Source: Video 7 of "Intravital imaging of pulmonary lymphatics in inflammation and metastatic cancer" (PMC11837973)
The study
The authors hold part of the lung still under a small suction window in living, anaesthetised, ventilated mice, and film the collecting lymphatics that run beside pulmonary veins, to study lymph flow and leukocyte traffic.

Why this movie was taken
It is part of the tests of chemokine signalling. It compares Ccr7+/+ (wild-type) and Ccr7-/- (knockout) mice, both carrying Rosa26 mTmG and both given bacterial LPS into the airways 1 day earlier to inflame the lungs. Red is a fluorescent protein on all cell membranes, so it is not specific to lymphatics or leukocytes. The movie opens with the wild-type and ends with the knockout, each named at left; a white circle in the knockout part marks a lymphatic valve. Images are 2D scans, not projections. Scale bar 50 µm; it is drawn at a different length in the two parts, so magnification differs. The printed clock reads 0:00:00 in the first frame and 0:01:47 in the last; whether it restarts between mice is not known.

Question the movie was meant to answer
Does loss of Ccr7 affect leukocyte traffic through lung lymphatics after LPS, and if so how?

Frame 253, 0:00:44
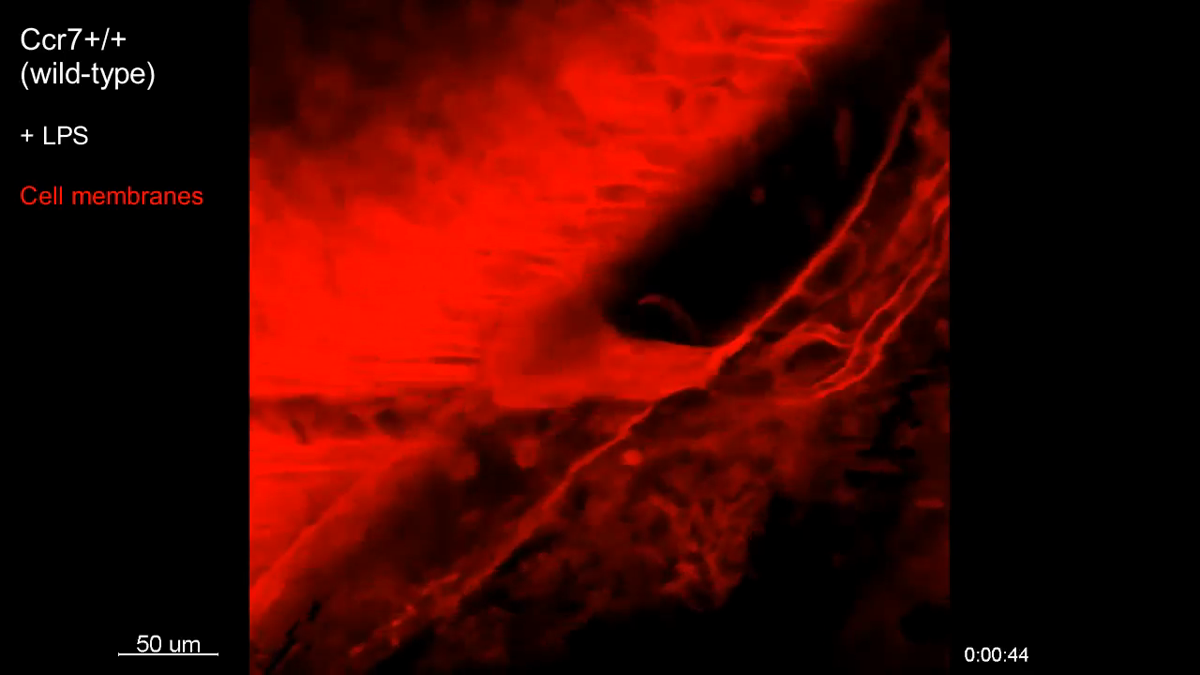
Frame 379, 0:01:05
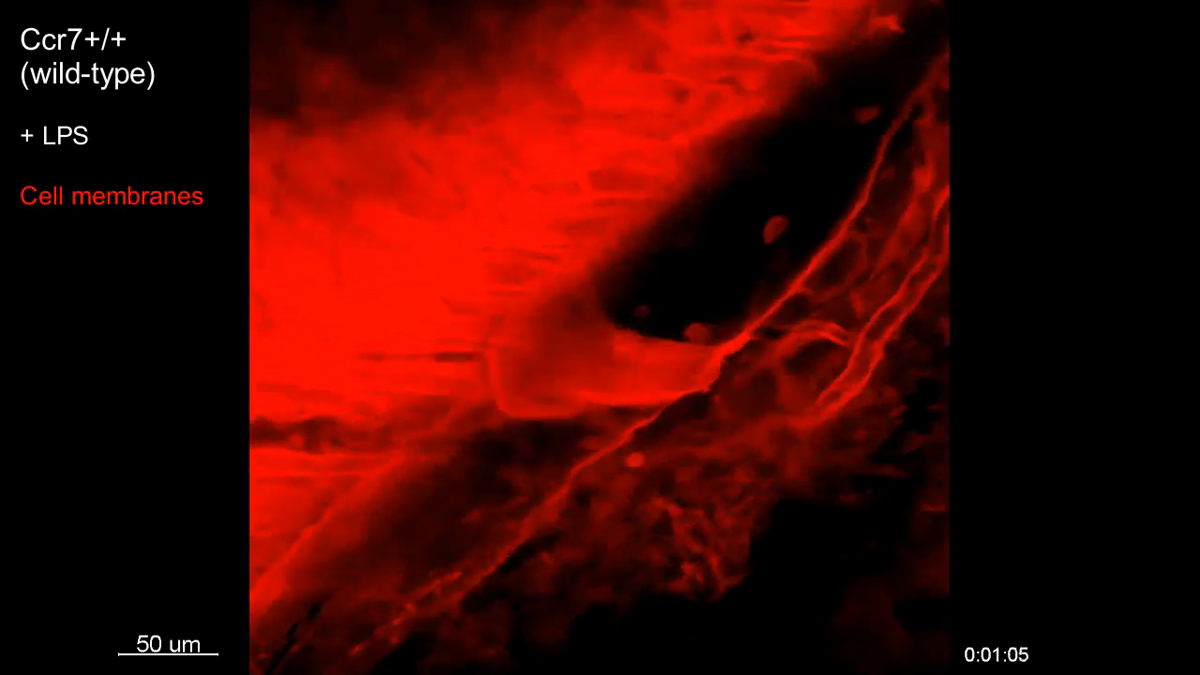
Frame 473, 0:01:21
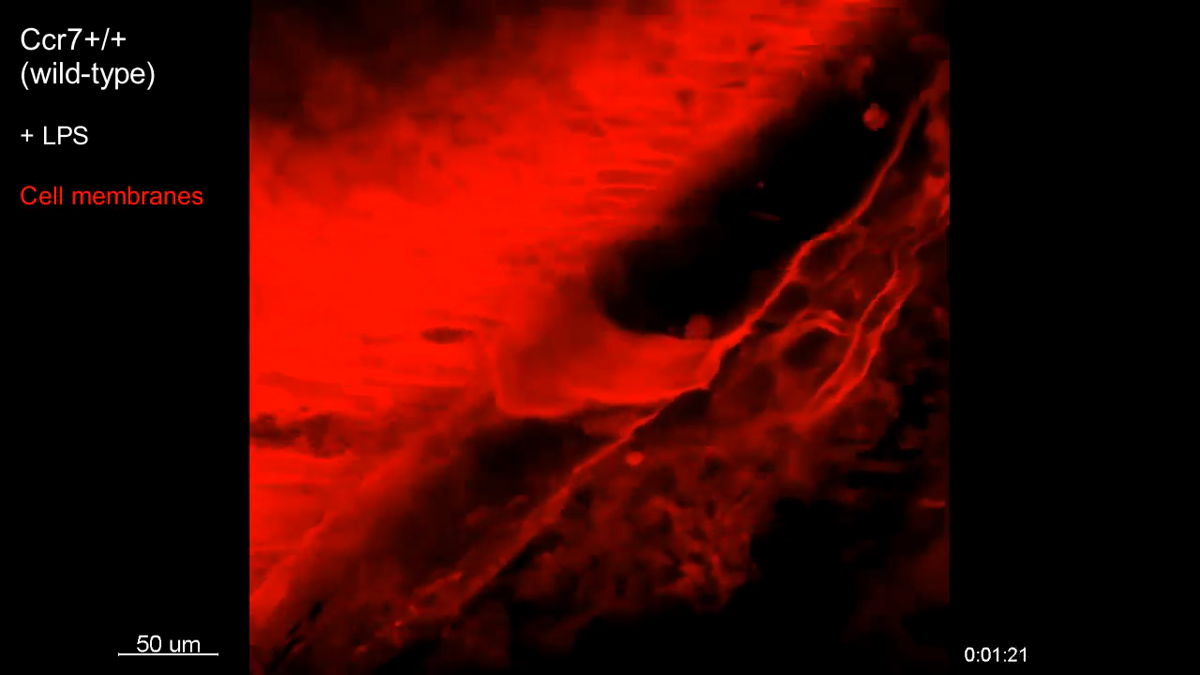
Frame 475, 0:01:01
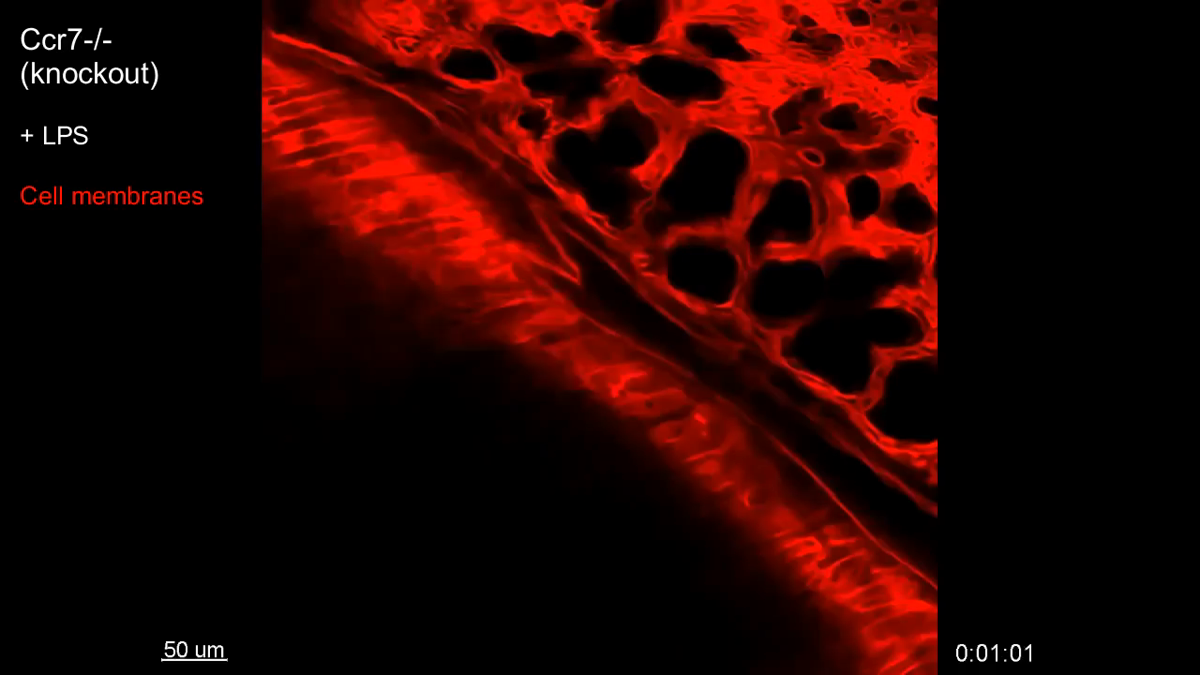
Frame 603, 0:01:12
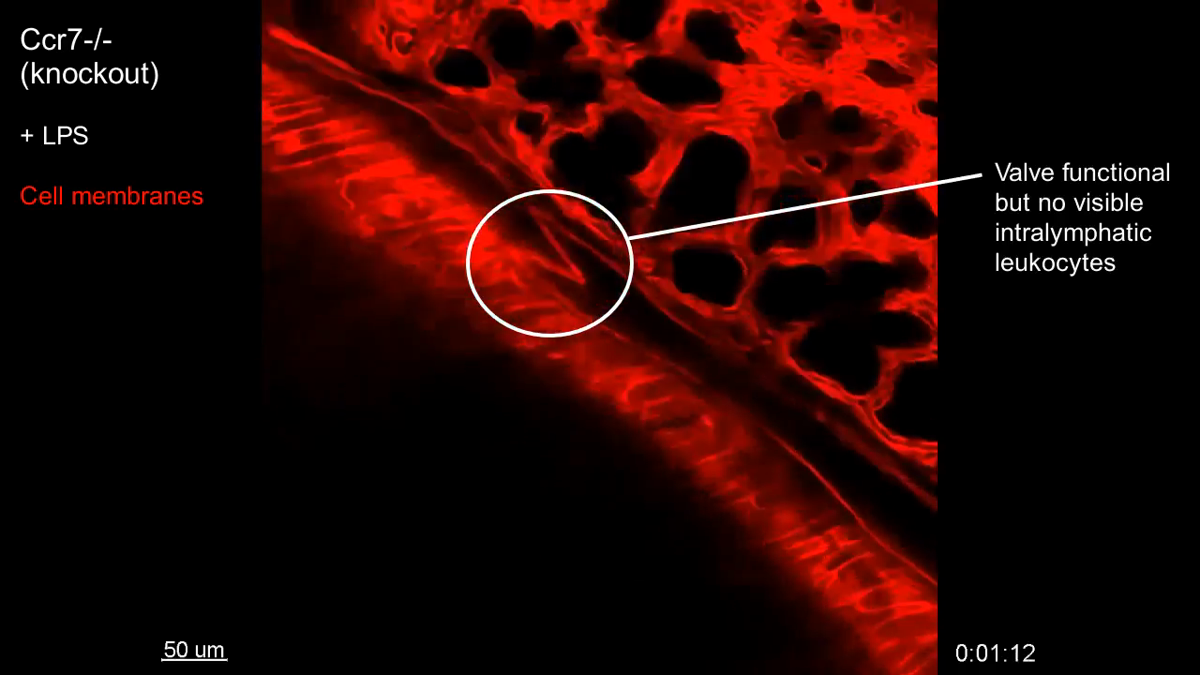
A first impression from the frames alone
One leukocyte glides slowly along a valve leaflet, stops, and holds while others are washed past. Frames: from about 0:49 a rounded cell moves about 25 µm along the downstream leaflet face, settles by about 0:58 and is still there at 1:21, while free cells pass several times faster. Established: slow travel along endothelium followed by arrest is the classic picture of rolling and adhesion, and adhesion to lymphatic endothelium occurs in other LPS-inflamed lungs of this study. Inference: the leaflet itself may capture leukocytes. The alternative is passive parking in slow lymph behind the leaflet. This is a single cell.

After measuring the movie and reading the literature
One immune cell parks on a valve flap
In an inflamed mouse lung, one immune cell drifted slowly along the back of what looks like a lymph-vessel valve flap and then stayed put for about 18 to 22 seconds while others were carried past; whether it stuck there or rested in still fluid was not tested.

The tests that would decide between sticking and resting in still fluid (inert beads, adhesion blockade, 3D imaging, many dwell times) cannot be run on this movie. What follows rests on one cell in one vessel.

That cell is real. With duplicate frames removed and every wild-type frame aligned to the presumed valve leaflet, it leaves one unbroken trace. It appears behind the leaflet at about 0:49, travels some 25 um along it, slowing from 4.3 to about 1 um/s, is near its final place by 0:59, creeps until about 1:03, and stays to the end at 1:21. Its mean position then shifts by under 3 um in x. Other cells in the pocket moved at 12-15 um/s meanwhile, and 6-13 um/s at other times.

The first reader joined glide and stop into rolling and arrest. They should be separated. The glide is about as fast as lymph should carry a cell that near a wall, roughly 2-4 um/s (inference, linear shear). An earlier cell also skimmed the leaflet at about 4 um/s, then left. Slow travel alone does not show rolling.

The stop is better evidence for holding, but thin. About five traces entered the near-leaflet band and one stayed. Only two cells reached the parking spot: one stayed, one passed through. The others lifted off earlier and say nothing about that spot. Adhesion is my leading reading at about 55%. A still or recirculating pocket, about 33%, fits the gradual slowing, the slight backward drift, and simulated recirculation near valves. The cell also settled 2 um toward the leaflet and dimmed, which fits sinking or leaving the plane as well as spreading. Contact, cell type and mechanism are unseen.

Repetition is weak: one possible case in four movies, a round body at a leaflet edge in Video 6 that never arrives and may be the leaflet itself. Sampled frames of Videos 3, 4 and 8 showed none. Knockout and toxin-treated vessels carry almost no cells, so they are not controls.

The source paper already reports rolling and adhesion on lung lymphatic endothelium after LPS (Video 3, Fig. 3F). Fig. 4D-E, this experiment, counts only flowing cells. The passages read do not mention a leaflet. Arrest in skin lymphatic capillaries and ICAM-1-dependent crawling are published. What remains new is one timed example near a leaflet, a small extension of known behaviour. That leaflets capture cells preferentially is untested.

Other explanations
(a) Passive parking in slow or recirculating lymph: about 33%. For: smooth slowing, -2.8 um backward drift, pocket shape, and recirculation near valves in simulation (PMC11141778). Against: one earlier cell (1 of 1) crossed the parking spot and left. The cells at 187-197 and 377-391 do not count against it: they lifted off upstream, at x~660-680, before the parking spot. No flow probe exists within 5 um of the parked cell during the hold. (b) Held by something else (a tail or thread, gravity, endothelium just out of plane): about 10%. A cell with a long tail at 253-265 had its tail end near the later parking site. (c) Splice, registration error or successive different cells: about 2%; the trace is unbroken after duplicates are removed. 'Leaflets capture cells preferentially' is untested.

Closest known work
Nearest, PMC11837973 (source, passages opened): rolling and adhesion on lung lymphatic endothelium in the same LPS model. Left as new: one example near a presumed leaflet, with speeds and a hold time. PMC6440485 (passages opened): dendritic cells and T cells arrest in ear-skin lymphatic capillaries, many for over half of an hour; different vessel and timescale. PMC5347029 (passages opened): ICAM-1/MAC-1-dependent neutrophil crawling in inflamed cremaster lymphatics; no leaflet arrest in the passages. PMC8161367 (review, passages opened): detachment and passive transport in collectors, one T cell rolling at about 16 um/s in a dermal collector. PMC11141778 (passages opened): simulated recirculation near valves, supports the passive rival. PMC12584878 (passages opened): leaflet faces differ in gene expression and valves are proposed to guide leukocytes; no live arrest. PMC11430110 (preprint of source): seen in search, not opened.

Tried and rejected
Raw template tracking jumped to other cells when the cell was faint; replaced by leaflet-registered, background-subtracted tracking. Automatic free-cell linking broke tracks and picked up wall residuals; seeded following used, and the 337-357 seed discarded because it jumped onto the parked cell. First v6 alignment failed (median score 0.53); repeated with a tighter template, 179 of 252 frames >0.75. A v3 monocyte at the leaflet in frame 501 was rejected as a repeat: absent in neighbouring frames. A persistent wall-side body in v8 was not counted: not on the leaflet. 'Slow glide means rolling' was rejected as unproven. My earlier statement that two other cells argue against a trap was narrowed to one, since the other left before the parking spot.

